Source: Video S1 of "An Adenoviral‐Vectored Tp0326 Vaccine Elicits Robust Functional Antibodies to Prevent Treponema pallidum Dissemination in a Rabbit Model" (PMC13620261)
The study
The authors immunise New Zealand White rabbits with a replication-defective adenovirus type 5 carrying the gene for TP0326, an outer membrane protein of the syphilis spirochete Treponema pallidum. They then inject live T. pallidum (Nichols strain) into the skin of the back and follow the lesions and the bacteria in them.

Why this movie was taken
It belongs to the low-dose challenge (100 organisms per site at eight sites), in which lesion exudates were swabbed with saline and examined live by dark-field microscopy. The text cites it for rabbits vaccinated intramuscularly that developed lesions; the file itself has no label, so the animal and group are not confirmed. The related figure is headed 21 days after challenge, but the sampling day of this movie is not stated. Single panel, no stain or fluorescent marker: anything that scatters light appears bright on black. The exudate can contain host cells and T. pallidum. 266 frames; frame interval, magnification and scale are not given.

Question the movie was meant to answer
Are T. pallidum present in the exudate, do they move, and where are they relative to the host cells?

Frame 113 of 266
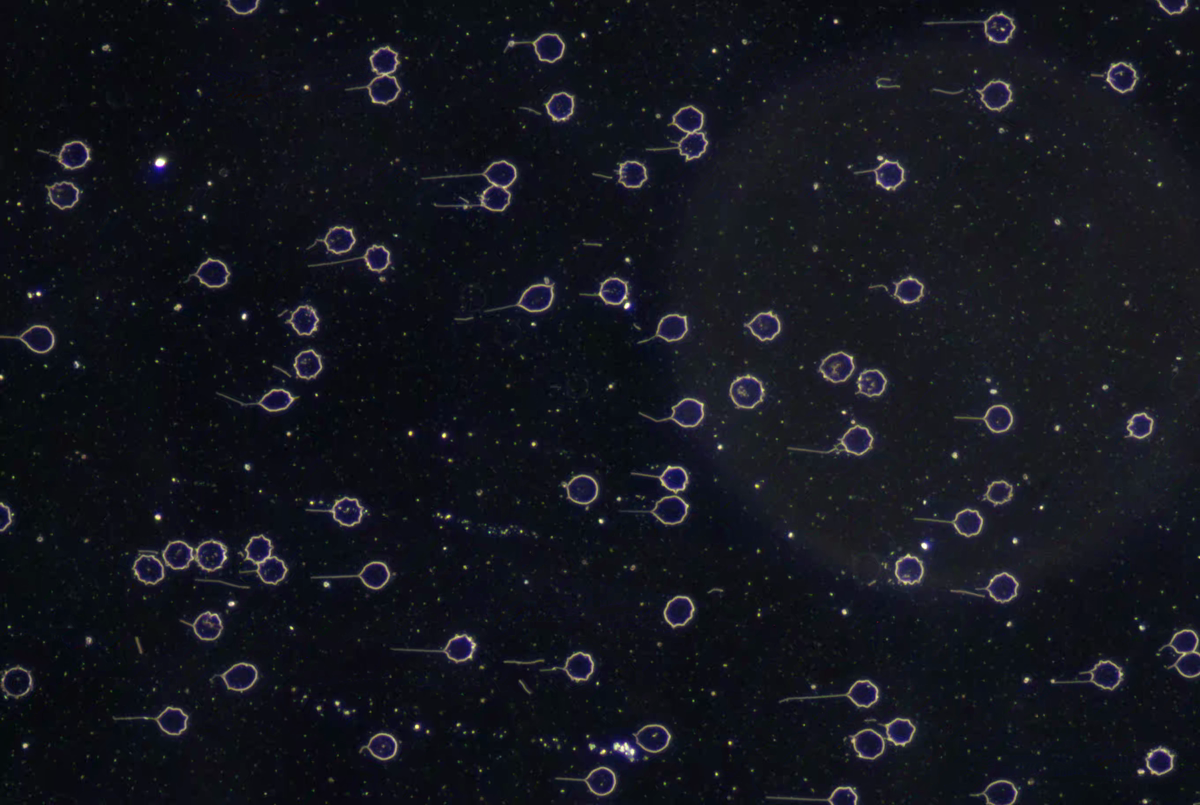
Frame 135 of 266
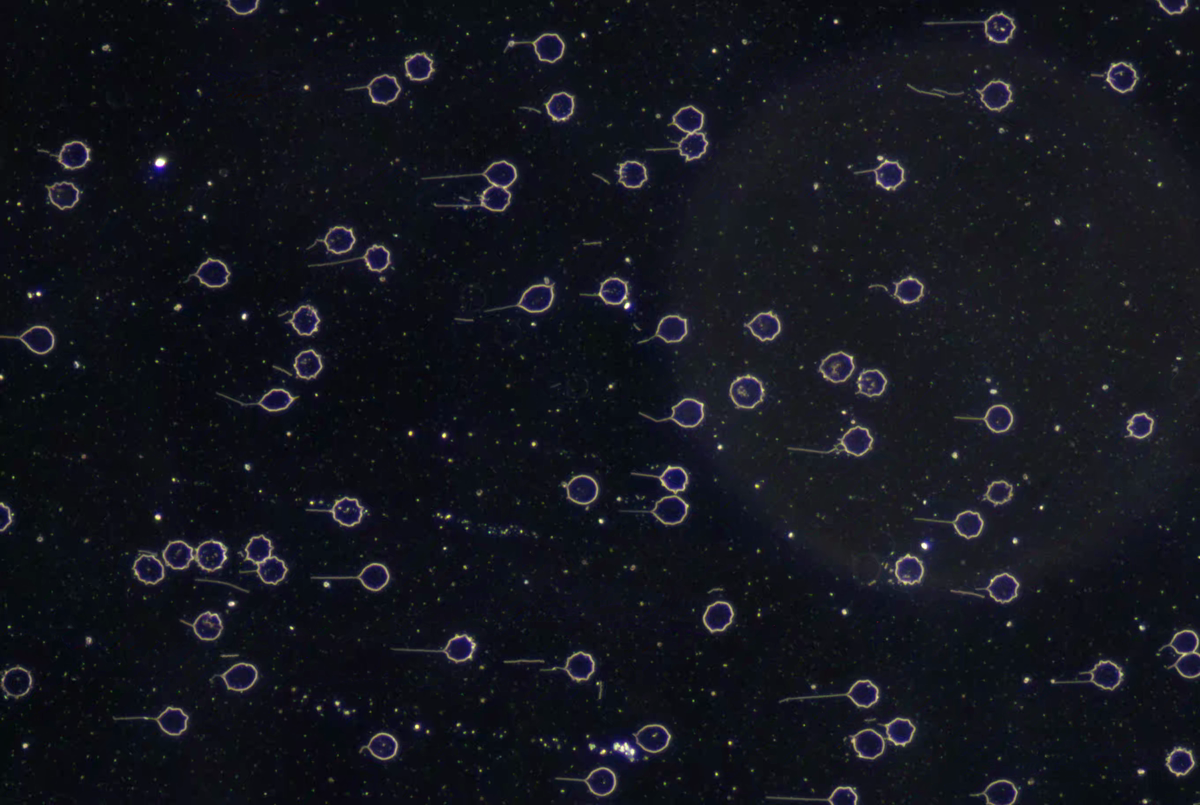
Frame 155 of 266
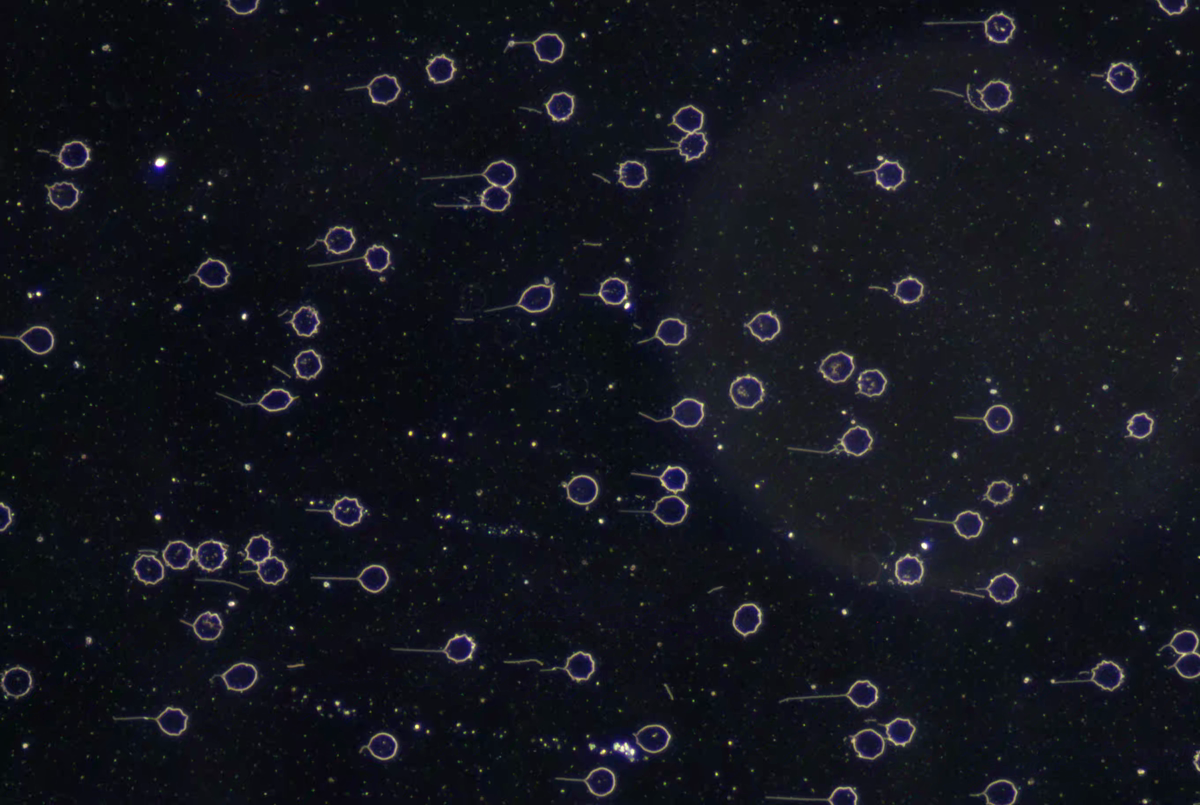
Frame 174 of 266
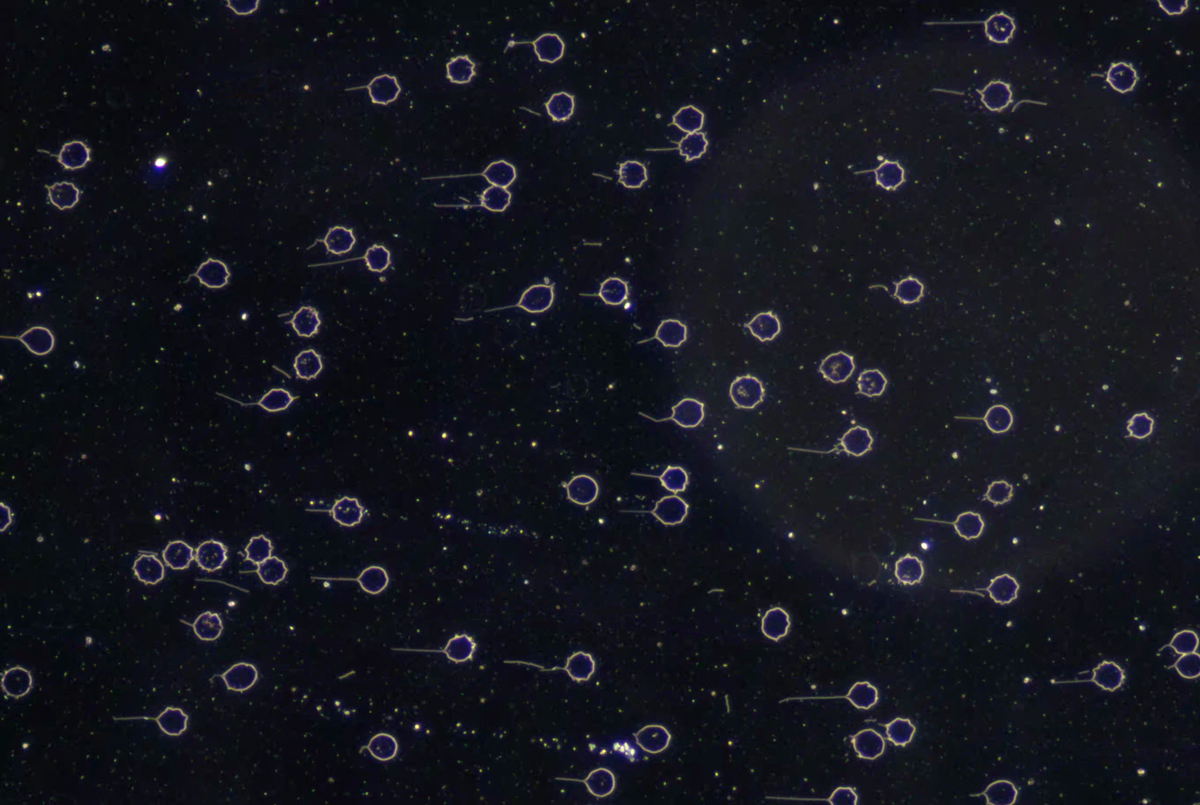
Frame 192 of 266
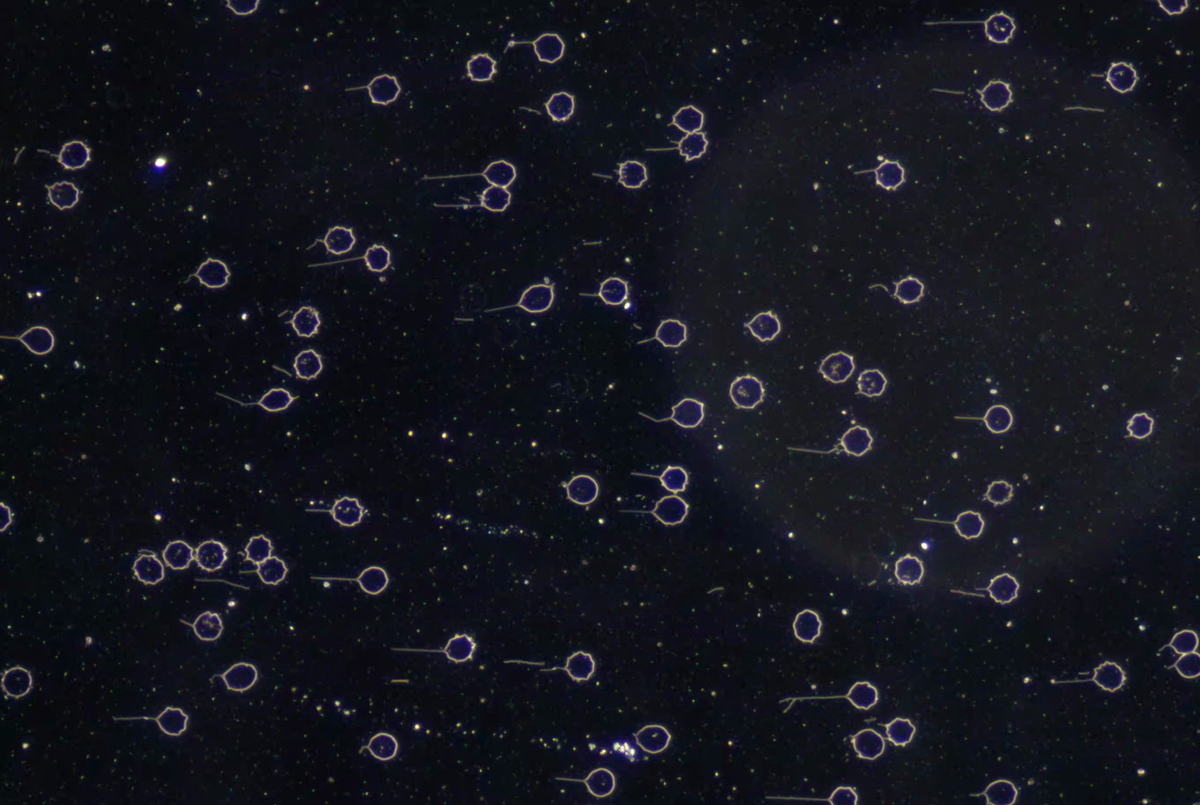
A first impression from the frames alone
A short thread detaches from a host cell without retracting and then waves like an independent filament. The thread leaves the cell margin between frames 147 and 148, keeps its fixed end and length, and swings its free end. The cell stays held by another thread and ends slightly displaced across the flow and less drawn out. This is opposite to the lemon cell's shortening thread. Together they suggest that two kinds of mooring coexist: membrane tethers and separate filaments bridging cell and glass. If the second kind is T. pallidum, the movie would show one bacterium breaking its hold on a host cell under force. The identity is inferred. A tether that broke at the cell end and stayed stuck to glass is still possible.

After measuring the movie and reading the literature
Mooring threads let go of dragged blood cells
A short thread holding a flow-dragged, probably red blood cell to the slide let go at the cell end, kept its length and wobbled about its stuck end; three more releases occur in the second movie, and what the threads are made of was not tested.

The thread's identity, the scale and the frame interval are untested. What follows is what the pixels show.

The release is real, in 1 of 54 cell regions of this movie, but not at the cell described. The thread beside that cell is free from the first frame. The matching cell is near the lower right edge, held by one long and one short thread. The bridge to the short thread stays at 66-78 grey through frame 146, falls to 39 at frame 148 and never returns. The thread keeps its 10.5 px length and its fixed end for about 100 frames, and swings between -21 and +27 degrees. The cell moves 1.74 px downstream within ten frames, four times the largest earlier shift, and about 3.5 px in all, with 2 px across. The shift is mainly along the flow and the cell rounds only slightly.

Video S2 holds three more releases in 54 cell regions. All three threads stay on the glass and swing. None of the three cells clearly jumps, so load-bearing is supported in 1 of 4 events.

What the threads are is open. If the cells are rabbit red cells, the main thread is about 2.4 um, too short for a whole Nichols treponeme of 6-20 um. That argument fails for two of the three S2 threads, at roughly 23-29 and 38 px, which would be compatible with one. One of these may have shortened, from about 29 to 23 px, though overlap with the cell rim explains part. Lack of retraction does not settle it: a cut membrane tube has no reservoir to retract into. The coil test showed nothing but had no positive control, and the swing-length comparison has one thread against it. I put a host strand or fibre at about 65% and a treponeme at about 18% for the main event.

The paper uses Video S1 as evidence of internalisation; the text read does not report thread release, and Figs 7d and S9 could not be viewed. This event shows separation of a thread outside a cell and does not itself support uptake.

The nearest result opened is tether breakage in rolling neutrophils, with a forward jump of the cell. New here is release at the cell end in an unlabelled exudate. A membrane label plus a treponemal label, with scale and frame rate, would decide it.

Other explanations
(1) T. pallidum bridging glass and cell and losing the cell. About 18% for the main event, higher for the two longer S2 threads. For: stiff, length-conserving, waving end; two S2 releases of fitting length. Against: main thread short unless partial; no helix resolved. The coil test found no peak at 3.8-6 px in four threads (0.08-0.24 of power), but it had no positive control, so it does not count against the bacterium. (2) Other bacterium or unidentified filament, about 14%. (3) Focus or compression artefact, under 3%: it persists about 100 frames and recurs. Fibrin versus membrane tether cannot be separated and both sit in the 65%. 'Two kinds of mooring coexist' is not shown: the lemon-shaped cell's shortening thread was not measured here.

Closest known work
Nearest opened: PMC4928115 (passages). Neutrophils rolling under flow hang on 2-30 um tethers; tether break gives a forward jump (displacement 1.7 times greater in the first frame step, n = 22). Same: a load-bearing thread is lost and the cell moves downstream. Differs: labelled neutrophils on P-selectin, described as breaking at the substrate anchor; here the cell end lets go and the glass end stays. Left as new: four such releases, at the cell end, in unlabelled lesion exudate, with a cell jump in only one. Also: PMC11868658 (passages opened) Nichols size and coil; PMC13720188 (passages opened) attached and free T. pallidum in co-culture, no release under flow in the passages read; PMC12413778 (opened, no matching passages). Not opened: PMC10032539, membrane nanotubules mooring T. cruzi in flow, and PMC8230032, neutrophil tether review (abstracts).

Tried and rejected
Cell at the stated location: thread free from frame 1. Cells at (632, 174), (580, 667), (908, 289), (258, 570), (497, 185) and (995, 94): no release at 147-148, or thread already free at frame 1. Automated flicker survey: picked up this thread but mostly passing cells, and missed all three S2 releases, so its empty results do not count. S2 (1124, 368): cell knob, no release; S2 (480, 680): glass end shifts but thread stays attached. Coil periodicity: no peak, but no positive control. Swing versus length: three fits failed or too few frames and one thread against the trend. An earlier statement that S2 had one release was wrong; the cell survey found three. Drift speed and self-propulsion of free filaments were not tested.

